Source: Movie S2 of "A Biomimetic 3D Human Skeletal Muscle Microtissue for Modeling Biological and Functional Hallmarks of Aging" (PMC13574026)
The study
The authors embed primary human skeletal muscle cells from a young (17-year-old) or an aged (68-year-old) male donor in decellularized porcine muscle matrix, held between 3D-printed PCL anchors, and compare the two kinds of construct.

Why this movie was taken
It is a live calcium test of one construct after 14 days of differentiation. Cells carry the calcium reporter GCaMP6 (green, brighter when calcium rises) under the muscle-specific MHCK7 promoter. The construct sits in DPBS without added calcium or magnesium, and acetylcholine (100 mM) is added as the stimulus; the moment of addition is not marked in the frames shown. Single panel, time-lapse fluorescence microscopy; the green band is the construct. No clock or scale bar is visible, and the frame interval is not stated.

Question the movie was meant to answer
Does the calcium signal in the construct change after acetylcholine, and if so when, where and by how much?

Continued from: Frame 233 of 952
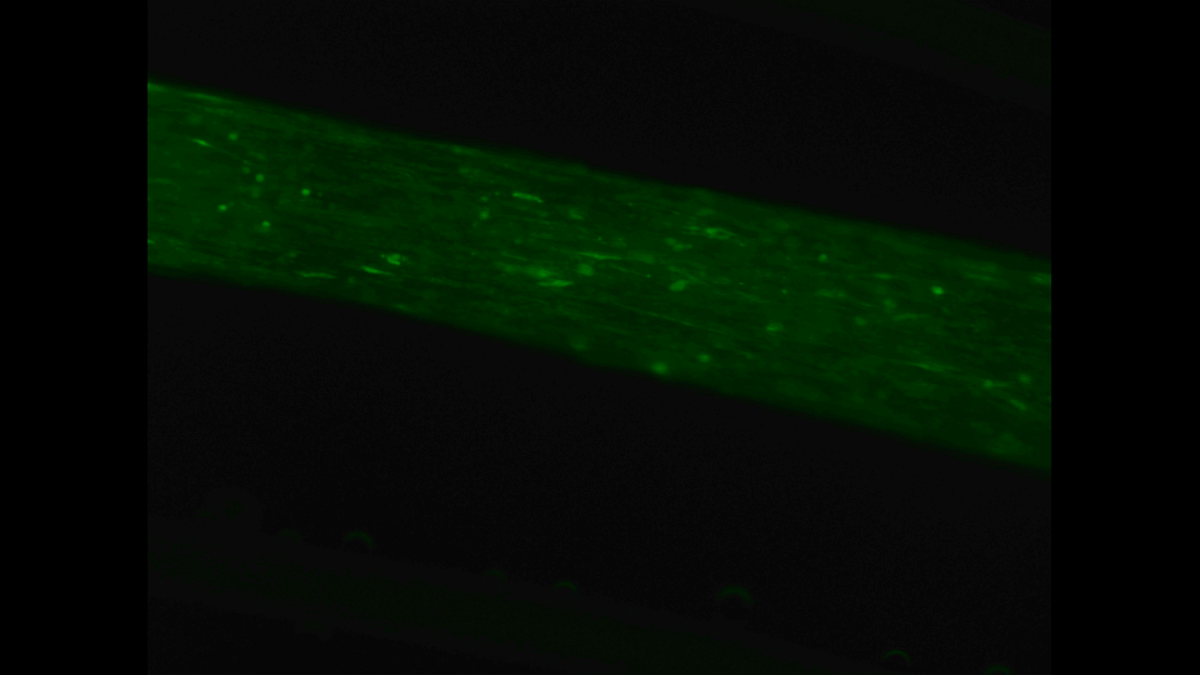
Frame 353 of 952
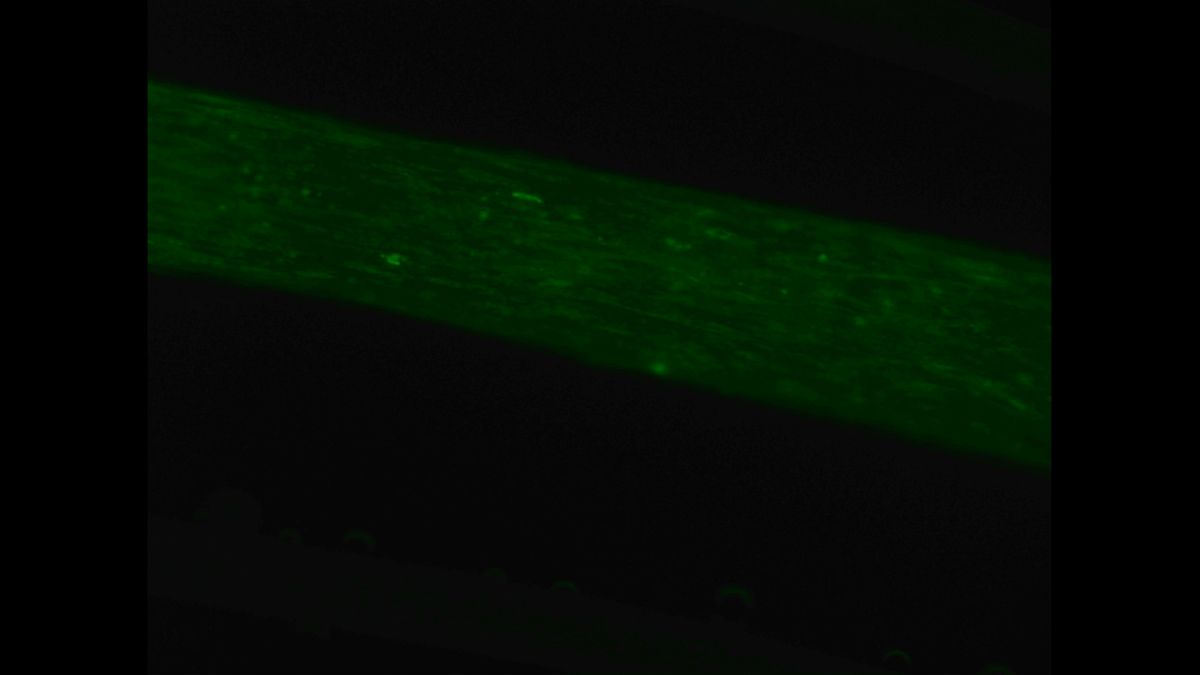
The young myotubes are now mostly clearing their calcium, but the far end is still joining in. Several cells there pass half of their rise around frames 225–235 and peak near 243–265, one fainter cell near 281, and the tissue around them peaks around 263, some 60 frames after mid-strip. Responders in mid-strip and at the early end fall to half near frame 250, those at the far end near 300, and by frame 353 the typical responder keeps about a fifth of its rise. The rod-like cell barely changes, which argues against bleaching or focus loss as the whole cause.

A few cells have begun to fire again: a cell beside the mid-strip patch and two small ones toward the early end rise a second time around frames 303–321, and a thin far-end myotube does so near 343. No washout is shown, so these cells probably still have agonist and refilled stores. Receptor desensitization with SERCA reuptake and export would explain the general decline, but these cells show that it is not complete everywhere. The strip's edges show no contraction or relaxation.

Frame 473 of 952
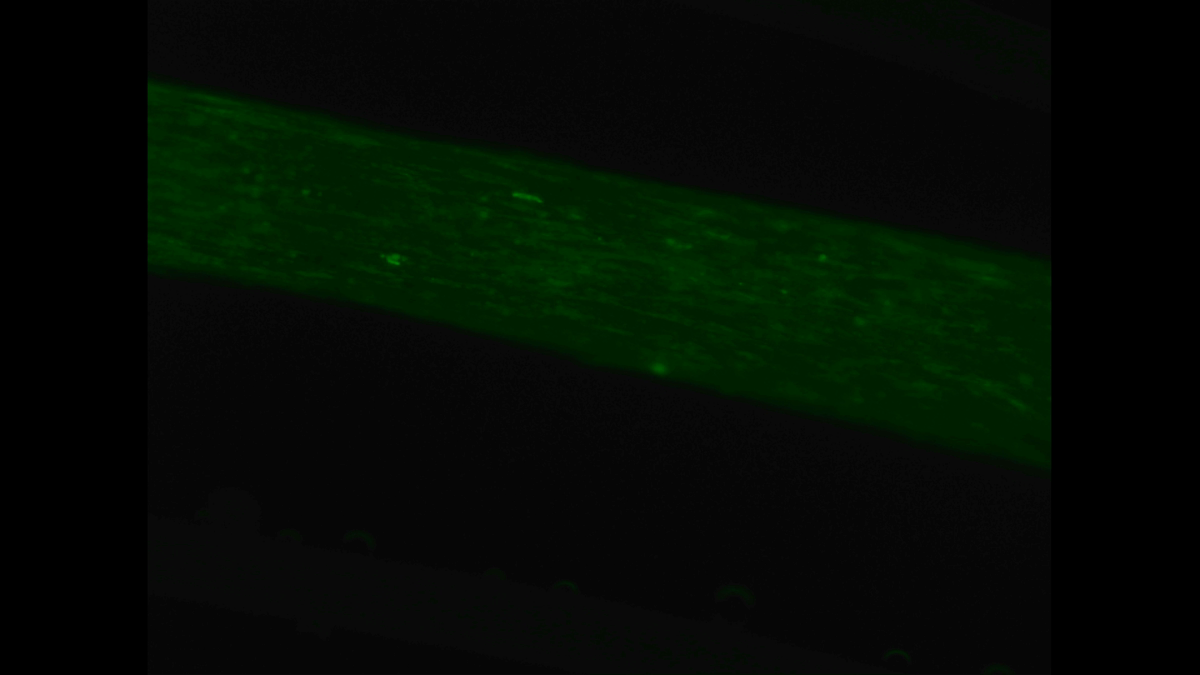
Most young myotubes are in a slow decline, but a few keep cycling calcium. A thin cell near the strip's early-responding end brightens and fades at about frames 373 and 435, and a thin far-end myotube peaks near 423 after dipping near 393. The cell beside the mid-strip patch and two small cells toward the early end each fire again between about 379 and 417, and a structure touching the bright clustered cell flickers twice. One small far-end cell flares near 385 and fades slowly. The cells do not rise together, so each probably runs its own cycle of RyR1 release and SERCA reuptake, perhaps triggered by receptors that remain active or by partly desensitized, depolarized membrane.

These repeats show that at least some stores refilled without external calcium. Elsewhere GCaMP6 slips by about 4%, including a small ring-shaped cell past mid-strip that fades into its neighbours; this fits the tail of calcium clearance, with some bleaching possible. The rod-like cell stays bright and steady, which again suggests high expression or lastingly raised calcium. The strip's edges do not move, so no contraction is visible.

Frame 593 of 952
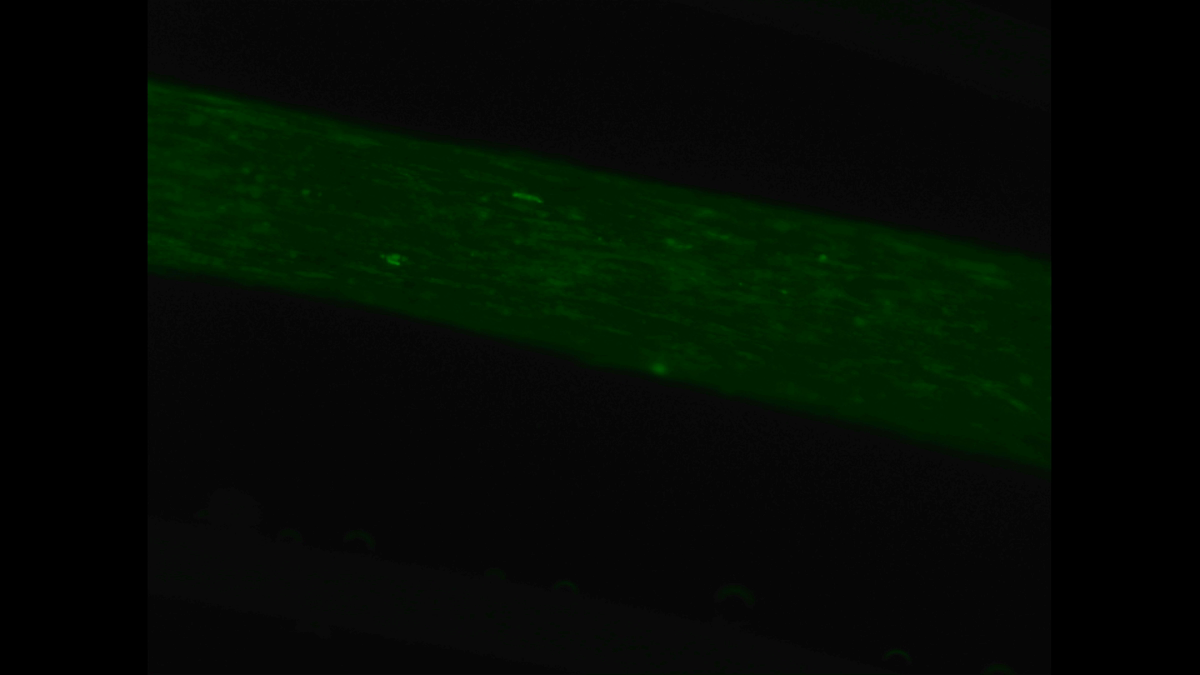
Most young myotubes stay quiet, but a handful still oscillate. The thin cell at the early-responding end peaks near frames 497 and 553, continuing a steady rhythm of about 60 frames, and the thin far-end myotube peaks near 507, at a slower rhythm of about 85. Another far-end cell rises near 519, as does the structure touching the clustered cell. Different rhythms in different cells argue against an imaging artifact or a shared mechanical disturbance, and point to cell-autonomous cycles of store release and SERCA refilling.

The rest of the strip dims by about 2–3%, alike in streaks and small bright cells. That shared drift fits either the last calcium being pumped back and exported, or gradual reporter bleaching, and bleaching is now a serious alternative. The rod-like cell and the rounded cell on the strip's edge remain above their neighbours. With no washout shown, the silence of most cells fits receptor desensitization, although partly emptied stores would look the same in them. The strip's edges hold still, giving no sign of contraction.

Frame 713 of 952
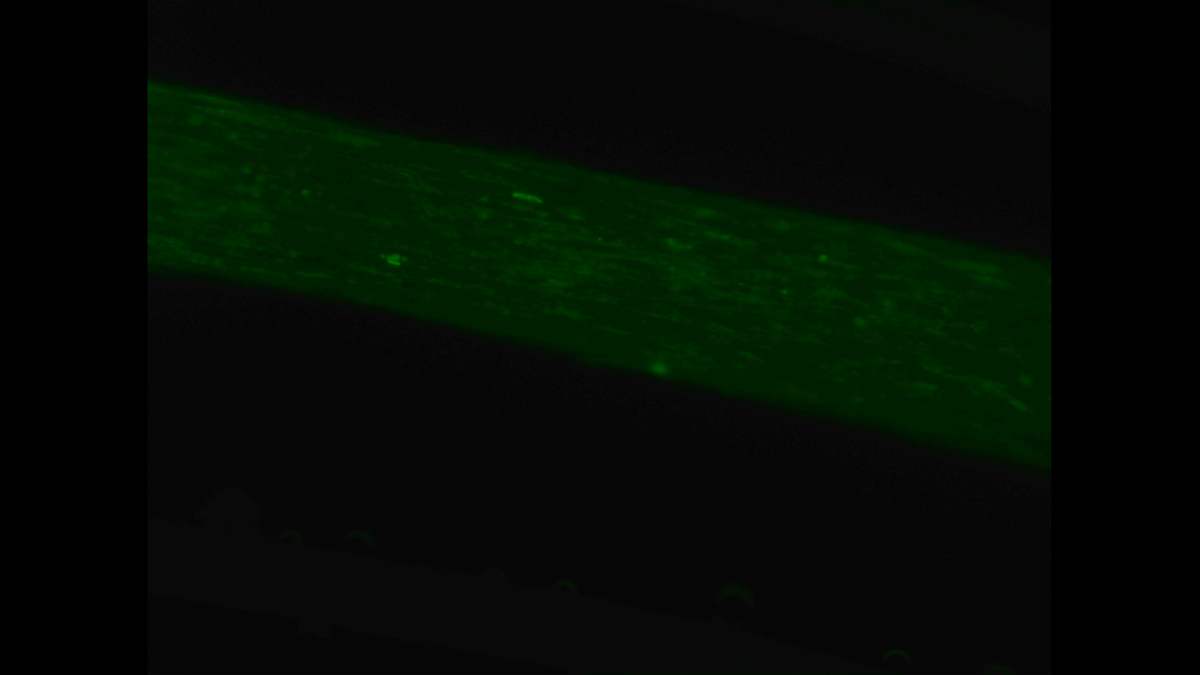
The remaining calcium activity in the young myotubes is dying out. The thin cell at the early-responding end peaks twice more, near frames 611 and 669, the second time more weakly, and the thin far-end myotube gives a smaller last peak near 613 before going flat. Another far-end cell rises near 637, and a spot on the strip's edge brightens once near 665 and decays slowly. Each oscillation ends with shrinking peaks, which fits a gradual loss of releasable calcium into the calcium-free bath or a slow fall in receptor drive.

Everywhere else GCaMP6 still slips, by about 1–2% over this interval. The decline is slowing but has not stopped, so bleaching fits it at least as well as continued clearance. The rod-like cell, the clustered cell and the rounded cell at the strip's edge still stand out, so their brightness has outlasted the response and remains best explained by high expression or lastingly raised calcium. The strip as a whole shows no contraction.

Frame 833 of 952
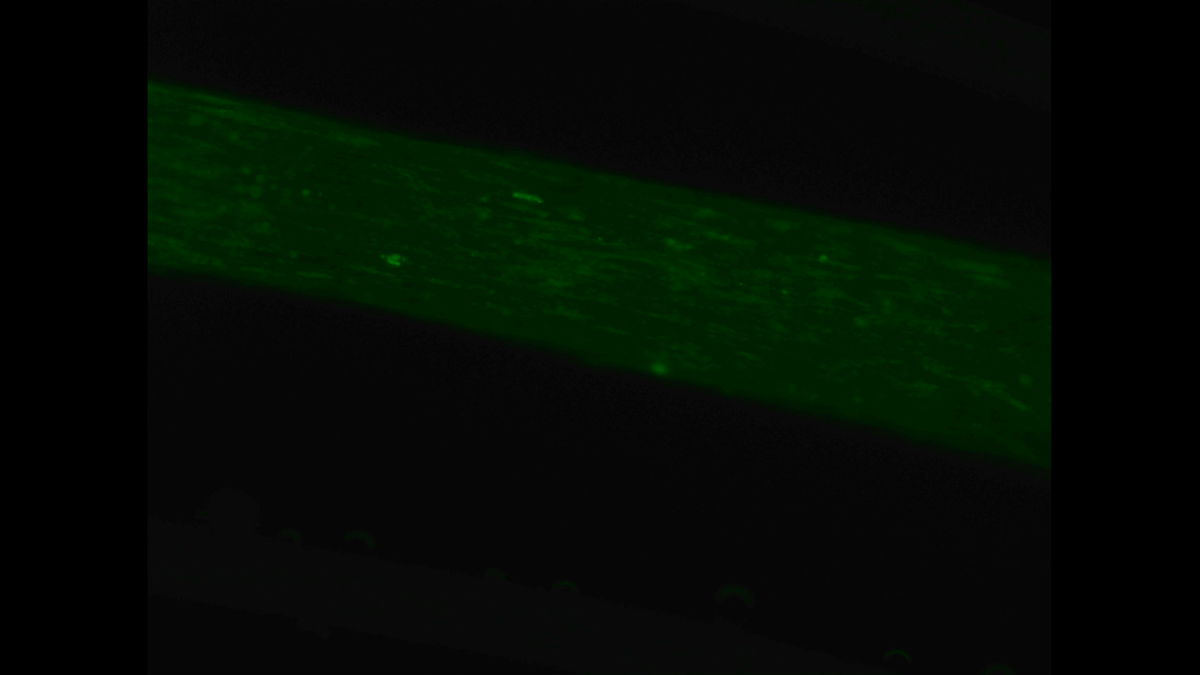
The young myotubes are now close to silent. The thin cell at the early-responding end gives one last, weak rise between about frames 725 and 749, and after that no cell starts a transient. The acetylcholine episode therefore ran as one large staggered response followed by a long tail of oscillations in a few cells, not as a single clean transient.

With no washout shown, receptors held in desensitization would explain why most cells stopped early. The bath adds a second limit, since store-operated entry through STIM1 and Orai1, which recovers calcium from outside in skeletal muscle (PMC8332569), has little external calcium to draw on; shrinking oscillations would fit such a slow loss. The movie cannot tell these apart.

GCaMP6 across the whole strip falls by another 1–2%, evenly from end to end, as bleaching or slow clearance would give. No cell shows a late, sustained rise, so there is no sign of spreading calcium overload despite the very high dose. The strip's edges hold still, with no visible contraction.

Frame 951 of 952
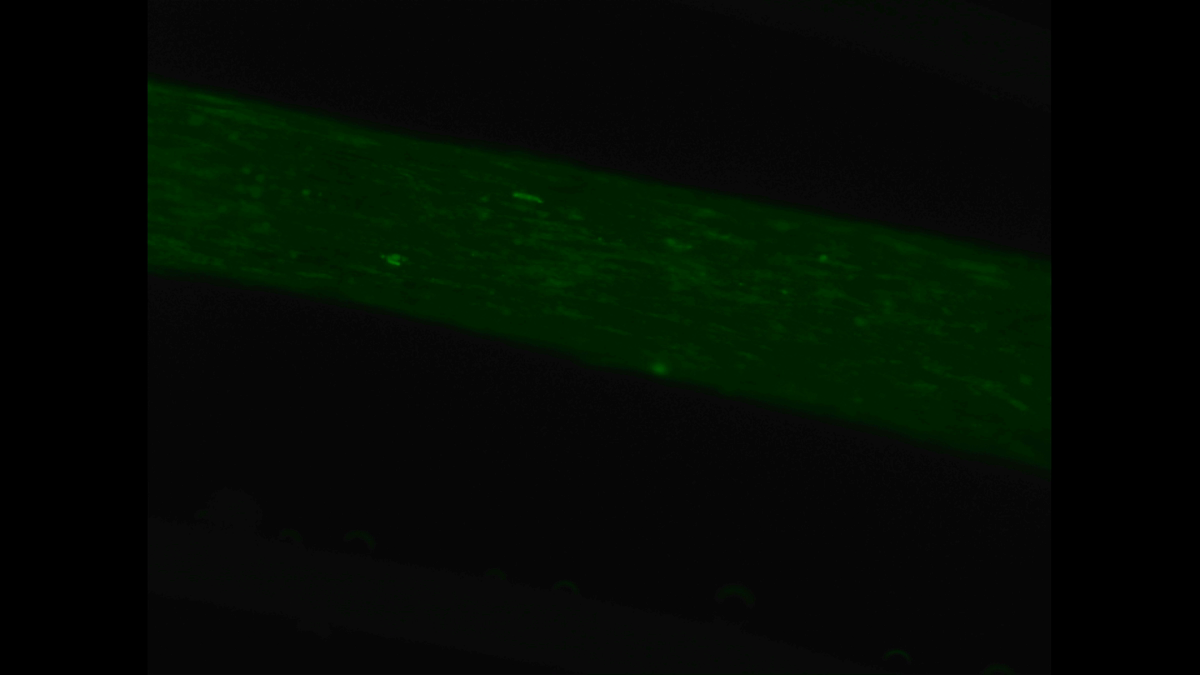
The young myotubes end the recording nearly silent. One small mid-strip cell that had been among the strongest early responders gives a brief transient near frame 905 and fades within about 20 frames, so its store can still release calcium. The rest changes only by a slow, shared decline of 1–2%, which fits bleaching or the last of clearance. This stretch also reveals the source of the title footage: the same transient and the same fine flicker appear there, so the opening is a copy of these late frames and not a pre-drug baseline.

Across the movie, calcium does rise after acetylcholine is marked. About forty cells in mid-strip and at one end brighten within about ten frames, cells at the far end follow over the next sixty or so, and most have cleared by about frame 350, while a few oscillate until about frame 750. The tissue as a whole rises by about a fifth and peaks near frame 201. That uneven response probably reflects drug arrival, receptor density or excitation–contraction coupling. Without a vehicle control, mechanical disturbance from adding the drug remains possible. No contraction is visible.

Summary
Human myogenic cells from the 17-year-old donor, as the title states, form an aligned strip in decellularized muscle matrix. GCaMP6 under MHCK7 reports calcium in cells with a muscle programme. In skeletal muscle generally, acetylcholine depolarizes the membrane through nicotinic receptors, Cav1.1 opens RyR1, and the sarcoplasmic reticulum releases calcium that SERCA later retrieves. In this bath, internal stores would be the main source.

Frames 1–159, behind the titles, repeat footage from the end of the recording (about frames 783–940), so they are not a baseline. "+ Ach 100 mM" appears by frame 161, slightly out of focus. By frame 171 about forty cells in mid-strip and at one end have brightened; the far end follows mainly between frames 170 and 235. The whole strip's signal peaks near frame 201 and most responders clear by about frame 353. At least seven cells fire again, and some oscillate, until about frame 750; one brief transient follows near 905. A slow, strip-wide dimming continues to the end. Store reuptake, calcium export and receptor desensitization probably end the main response. No contraction is visible.

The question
Largely answered for the shape, less so for cause. Calcium rises after acetylcholine is marked: within about ten frames in mid-strip and at one end, some 35 frames later at the far end (medians). Display brightness, with surroundings subtracted, rises by about a fifth over the strip between frames 161 and 201 while the surroundings stay level, and by about a sixth in the tissue between bright cells. The typical responder roughly doubles relative to its own late level; the brightest cells reach the display limit, so their size is a minimum. The companion aged construct, shown with the same caption, has no such early rise; its cells brighten one by one much later, mostly after about frame 450. Still missing are a true pre-drug baseline, a vehicle control, the real moment of addition and the frame interval, so cause and latency are not secure, and one clip per donor cannot establish an age effect.

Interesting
1. A few cells oscillate long after the main response: one thin cell near the early-responding end repeats about every 60 frames, a far-end myotube about every 85, and both fade out. The oscillations are fairly certain; their driver is not. Incomplete receptor desensitization, slow membrane depolarization or store-driven cycling could explain them. Adding tubocurarine during this phase would test the receptors, and low-dose ryanodine or external calcium would test the stores. In other human myobundles tubocurarine strongly reduces the acetylcholine response (PMC4337710).

2. The far end responds later than mid-strip and the other end. Drug spreading along the strip or uneven excitation–contraction coupling could explain it. I am confident of the one-way delay and unsure of the cause. Perfusion from the opposite side should reverse it if delivery matters; electrical stimulation should abolish it.

3. The strongest responders include several rounded cells, while the aligned tissue rises less. They could be unfused myocytes with dispersed receptors, or stressed cells; their recovery, and one late transient, argue against dying cells. Staining for myosin heavy chain, nuclei, receptors and viability after imaging would test this. A lower dose would also help, because 100 mM, if it is the final concentration, is probably far above saturation.

